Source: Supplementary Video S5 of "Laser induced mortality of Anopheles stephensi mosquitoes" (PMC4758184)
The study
The authors expose female Anopheles stephensi mosquitoes, immobilised under CO2 anaesthesia, to single laser pulses of different wavelength, power, duration and spot size, and assess their condition 24 hours later. The beam is roughly centred on the thorax; depending on how each insect lies, its lateral, ventral or dorsal side faces the laser.

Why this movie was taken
It is a close-up, high-speed record of one mosquito given one pulse from a Q-switched Nd:YAG laser: 532 nm, 2.5 mm beam, 10 ns, 10 mJ (about 1 MW). Other videos show millisecond pulses of lower power. Single view, no fluorescent marker or stain; the insect is lit by a strobe flash, needed at this frame rate, so overall brightness varies and frames can be very dark for that reason alone. Recorded at 180,000 frames per second (about 5.6 µs per recorded frame) and played at 1/3600 speed. No clock or scale bar is seen in the frames supplied; the time of the pulse within the clip is not stated.

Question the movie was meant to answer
What, if anything, visibly happens to the mosquito's body around a nanosecond pulse, where, and when?

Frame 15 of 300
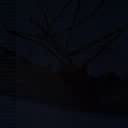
The subject is a female *Anopheles stephensi* under CO2 anaesthesia, lying still with several jointed legs raised and splayed. The legs converge on the trunk, and since all six attach to the thorax, that junction marks the segment the beam is centred on. The thorax is a stiff cuticular box packed with flight muscle, along with leg muscles, ganglia and air-filled tracheae, all bathed in haemolymph. In other insects, CO2 blocks glutamate signalling at the neuromuscular junction, which probably explains the slack, motionless limbs.

The experiment asks what 10 mJ delivered in 10 ns does to this body. Spread over 2.5 mm, it is only about 0.2 J/cm², but pigmented cuticle should absorb 532 nm light strongly, and heat can barely diffuse away in 10 ns. Damage could therefore be mechanical, by sudden vaporisation or pressure, rather than slow cooking. If the clip keeps every recorded frame, it spans about 1.7 ms, barely one wingbeat, so fast motion would more likely be physical than behavioural.

For now the insect looks intact: the leg shafts are continuous, and no plume or ejected material is visible at the thorax. The darkness reflects the strobe, and compression hides surface detail, so small injuries or an earlier pulse cannot be excluded.

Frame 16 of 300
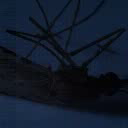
The mosquito itself has not visibly responded: the brighter strobe mainly reveals more of the same anaesthetised body. The legs hold their pose, bent sharply at the femur-tibia joints and rising from the thorax, so it probably lies on its back or side. The rounded bump beyond the front of the thorax is probably the head. On the opposite side, the fine lines converging toward the thorax may be wing veins meeting at the hinge, though the abdomen could contribute to that broad shape.

Stillness over one recorded frame is a weak test of injury. In 5.6 µs, tissue moving at 1 m/s would travel only about 6 µm, and no nerve-muscle reflex could act. A vapour burst or plasma flash at the cuticle would probably start at the thorax, yet the thorax stays dark while the background brightens broadly. With its outline continuous and no ejecta visible, there is no sign yet of the pulse.

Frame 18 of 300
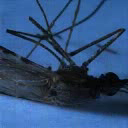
The mosquito has still not visibly responded: over about 11 µs the legs, thorax and head keep their positions and outlines while the strobe brightens the whole scene. The better light does clarify the anatomy. Fine veins converge on a hinge at the thorax, and alternating dark and pale patches mark the edge nearest the legs. In *Anopheles* these patches come from scales along the wing's leading edge, so the broad shape I partly allowed to be abdomen is mostly wing, probably with the abdomen behind it. Slender processes ahead of the head are probably the proboscis and palps.

This stillness means more than before. Sound crosses soft tissue at roughly 1.5 mm/µs, so a pressure wave could traverse the thorax within one recorded frame, although bulk movement would lag behind it. The thoracic wall shows no bulge, tear or plume, so this is probably the body before the pulse, though damage inside it would not show.

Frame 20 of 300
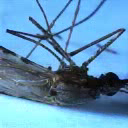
The mosquito still shows no visible response: over another 11 µs or so, its leg joints, thoracic wall and head hold their outlines. The brightening builds over successive frames and across the background, as a strobe would. Direct light from a 10 ns pulse should fall within a single recorded frame.

The better light makes the target easier to read. Below the leg bases lies a brown, plated side wall, probably the pleuron, and beyond it a greyer, rounded surface, probably the scutum of the back. The insect is therefore lying roughly on its back with one side toward the camera. Between these walls run the large flight muscles, which in flies power the wings by deforming the thoracic box. Darker cuticle probably absorbs 532 nm light more strongly, while pale scales scatter some of it, so heating could be uneven. The dark spot near the wing hinge was already present, so it is not a new wound.

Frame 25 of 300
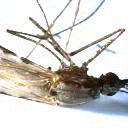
The mosquito still shows no visible response: across about 28 µs the leg joints, wing veins, wing hinge, thoracic wall and head all hold their places and outlines. The wing and its hinge seem to change tint, but the background shifts gradually with them, so this is the strobe rather than heating or charring of the cuticle. Thermal injury from a 10 ns pulse should also appear abruptly and be centred on the thorax.

The stronger light shows fine lengthwise texture on the rounded, intact scutum, beneath which the flight muscles lie. The head's large dark dome is probably a compound eye, whose screening pigments would absorb 532 nm light strongly if the beam's edge reached it. The background is now nearly saturated, so dark fragments of cuticle or scales would stand out, whereas thin, pale vapour could be missed. No fragments are visible, so this still fits a body not yet hit.

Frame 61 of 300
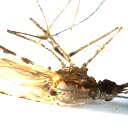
The pulse has struck, and the mosquito's head has thrown out tissue. The eye is a smooth dome up to about frame 31, when it turns slightly paler. One recorded frame later a narrow dark jet and a fan of finer spray leave it on the leg side, and within about 11 µs the dome has lost about a sixth of the head's depth. The jet fades over some 25 µs. A pale droplet or flake then flies back across the neck and thorax, and at least two dark fragments fly forward, all at several metres per second if the head is about 0.6 mm deep.

No muscle could start this so quickly. Probably the eye's screening pigment absorbed the light and explosive vaporisation burst the surface. The head moves the opposite way to the jet, toward its dorsal side and back against the thorax, at first about 1 m/s, as recoil would make it.

The foreleg swings up and away from the head within about 20 µs, before its base moves, and has turned by 3–4° at frame 61. That suggests a direct push from the blast rather than a pull through the body. The visible thoracic wall stays continuous; fading thin legs are strobe overexposure.

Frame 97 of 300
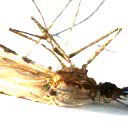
The head's recoil is now dragging the front of the mosquito's thorax with it. Over about 200 µs the head keeps sinking toward the dorsal side, more slowly than at first, and the mouthparts tilt with it. The front of the thorax and the foreleg base follow, while the region around the wing hinge hardly moves, so the trunk pitches by a degree or two about that region. The opposite knees swing forward and the wing's leading edge lifts slightly, partly as this tilt would carry them.

The foreleg reverses. It holds its raised position until about 270 µs after the pulse, then starts down and forward again. The sinking leg base, together with strain stored at the joint, could turn it around.

This is too brief for an insect reflex, so momentum from the ejection is the likely driver. The neck has not sprung back. Small dark marks between the legs lie along a thin leg segment that reappears as the strobe dims, so they are not ejecta. The thoracic wall remains continuous, with no new rupture.

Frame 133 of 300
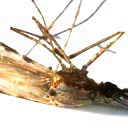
The mosquito continues to move passively, and the motion has passed from the head through the front of the thorax into the limbs. Over 200 µs the foreleg swings forward and down at a nearly steady rate, turning by 3–4° and passing back through the angle it had before the pulse. The opposite knees move slightly up and forward, and the wing edge lifts with them. The foreleg turns more than the tilting trunk, so it is probably pivoting at its base as well as being carried. Relaxed muscles would offer little braking, so its inertia persists.

The head has nearly stopped sinking, while the front of the thorax and the foreleg base still creep toward the dorsal side. The head stays crowded against the thorax; its neck membrane may have reached its limit or lost its elastic tension. The thorax remains unbroken.

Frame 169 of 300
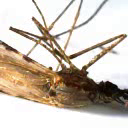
The mosquito's movement is now concentrated in the foreleg, which keeps swinging roughly 750 µs after the pulse. Its femur turns forward and down by about another 4°, matching the previous interval, so neither joint stiffness nor relaxed muscle is visibly braking it. The knee angle barely changes, meaning femur and tibia turn almost as a unit about the leg base. Assuming a femur of about 1.5 mm, the knee travels at roughly 0.5 m/s: passive momentum can explain this, whereas a reflex would normally need milliseconds.

The knees on the opposite side have almost stopped, while the thin segments beyond them still drift forward, probably lagging through inertia. The wing's leading edge rises but its trailing edge hardly moves, suggesting the wing is twisting or flexing at its hinge, so body tilt alone no longer fits.

The head stays crowded and ragged without recoil, so its deformation looks lasting on this timescale. The thoracic wall remains continuous, with no new ejecta evident.

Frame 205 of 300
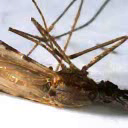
The passive movement is starting to be resisted, roughly 950 µs after the pulse. The foreleg still swings forward and down, but it turns only about 2.5–3°, against about 4° in the preceding interval, so the braking I could not see at frame 169 is now appearing. Its knee stays sharply bent and folds no further. The two knees on the opposite side, which had almost stopped, drift back slightly toward the abdomen and down, while some of the thin segments beyond them keep moving forward. This reversal probably reflects elastic recoil of the stretched leg-base membranes and cuticle, with the distal segments lagging as in a chain of loose links. A nerve-driven kick is unlikely this early, especially under CO2.

The wing's leading edge no longer clearly rises. The head remains ragged and pressed against the thorax; since about frame 133 it has eased back toward the leg side by no more than a tenth of its displacement. The thoracic wall shows no tear or plume.

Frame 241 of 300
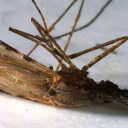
The mosquito's foreleg reaches the end of its forward swing, about 1.15 ms after the pulse. It turns less than 1° more, down from nearly 3° before, with the knee still sharply bent. This strengthens the case for braking, probably by the stretched leg-base membranes and relaxed muscle, with air drag on such thin limbs adding to it. The foreleg shows no rebound yet.

The opposite knees nearly hold still, so their small backward drift has not grown into a clear oscillation; if it was elastic recoil, it was weak or quickly damped. The thin segments beyond the knees still creep forward, as expected if momentum leaves the ends of the leg chain last.

The head stays ragged and crowded against the thorax, supporting lasting collapse of its wall, with only a trace of lifting back. The thoracic wall remains continuous; darker tissue and a motionless speck beneath the body reflect the dimming strobe rather than charring or new ejecta. This time is too short to judge survival.

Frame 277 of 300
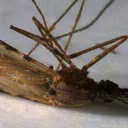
The mosquito's limbs are now showing what looks like passive elastic rebound, about 1.35 ms after the pulse. The foreleg has turned and swings back up by nearly 1°, its knee angle unchanged, so its stretched leg base is probably returning part of the energy it stored.

The opposite knees start to rise early in this interval and keep rising steadily while moving forward, reversing their earlier backward drift. Springy leg-base cuticle could drive this swing, or the distal segments, which still creep forward, could be pulling on the knees. A coordinated kick is unlikely so early under CO2, though timing alone cannot exclude direct stimulation of muscle.

The wing edge and thorax barely shift, so whole-body tilt cannot explain the knee movement. The head also lifts slightly toward the leg side, a small fraction of the distance it was driven. It stays ragged and crowded against the unbroken thorax, so the neck may recoil a little while the broken surface does not.

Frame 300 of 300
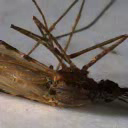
The mosquito's foreleg is still rebounding, about 1.5 ms after the pulse. It turns back up by a little under 1° more, roughly 1.5° in all since its furthest swing, with the bend between femur and tibia unchanged, so the return again pivots mainly at the leg base. Stretched leg-base membranes and cuticle may be giving energy back; in other insects, passive forces return denervated legs toward rest without motor activity (PMC3739007). The opposite knees also keep rising slightly. With the wing edge and thorax almost still, the leg joints themselves must be moving. A damped mechanical swing explains this without a nerve-driven kick, though direct muscle stimulation remains possible.

The head has eased back by about a quarter of the distance it was driven, so the neck keeps some spring. Its outline does not recover: it stays ragged and crowded against the thorax, as expected of an eye and cuticle that have burst. The thoracic wall remains unbroken to the end. Visible lasting damage is therefore confined to the head, while internal injury and survival at 24 hours cannot be judged here.

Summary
The mosquito behaves as a jointed cuticular body that absorbs light, throws off tissue and then moves passively. If every recorded frame was kept, the clip spans about 1.7 ms. The anaesthetised insect holds still with a smooth head until about frame 31, when the eye pales slightly. At frame 32 a dark jet and fine spray leave the eye on the leg side, and within about 11 µs its dome has collapsed. The head is driven the opposite way, toward its dorsal side and against the thorax, as recoil would make it. Pigment probably absorbed the light and vaporisation supplied the push; the ejection is seen, that step is inferred.

Momentum then spreads. The foreleg is pushed up and back within about 20 µs, probably by the blast. The front of the thorax follows the head and the trunk tilts by a few degrees. From about frame 80 the foreleg swings forward and down, stops near frame 241 and turns back. The opposite knees shift, pause and rise; the wing's leading edge lifts. Inertia with springy, damped joints explains this best, although direct muscle stimulation cannot be excluded. The head eases back by about a quarter of its displacement but stays ragged.

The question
Largely answered for this insect. The pulse falls at about frame 31, some 170 µs into the clip. Material leaves the head in frame 32, the jet fades by about frame 37, and separate fragments fly off until about frame 56. The head is displaced most by about frame 115. The front of the thorax is moved but its visible wall does not tear. Leg and wing movements run over the next 1.5 ms. In the paper's film of a 5.7 ms, 8.5 W pulse, a pale smoke plume instead rises and persists above the body, which fits slower heating.

Pulse timing is inferred from the damage; a one-frame glow on the front of the thorax at frame 31 may be laser-related, but a similar spot appears later on a leg, so it may be an image artefact. The far side and interior are hidden, strobe saturation hides pale vapour and some fragments, and one insect shows neither repeatability nor survival.

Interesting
1. The head bursts while the thorax shows no tear, although the beam was roughly centred on the thorax. Eye pigment may make the head the weakest target, or the beam may have sat forward. The burst is certain, its cause is not: the mean dose is about 0.2 J/cm², while melanosomes in a skin phantom needed about 1.4 J/cm² to cavitate under 50 ns, 532 nm pulses (PMC12125047). Compare pigmented and white-eyed mosquitoes, shield the head or thorax in turn, and film from two sides.

2. The foreleg is first pushed back, then swings forward by about 11° and returns with its knee angle almost unchanged. The reversals are certain, the elastic explanation only moderately so. Passive torques at fly leg joints act as a linear spring (PMC12324252), but the values given there suggest, by my rough estimate, swings lasting about 10 ms, slower than seen here. Bending of the leg or movement of its base may therefore matter. Give matched taps to anaesthetised, freshly killed and nerve-cut insects.

3. The wing's leading edge rises, mostly between frames 61 and 169, and stays raised at frame 300, while its trailing edge hardly moves. Trunk tilt alone cannot do this. The hinge may have twisted as the thoracic box changed shape, or a muscle was stimulated. I am confident of the lift but not its cause. Longer stereo recordings and micro-CT could separate temporary twist from lasting thoracic injury.

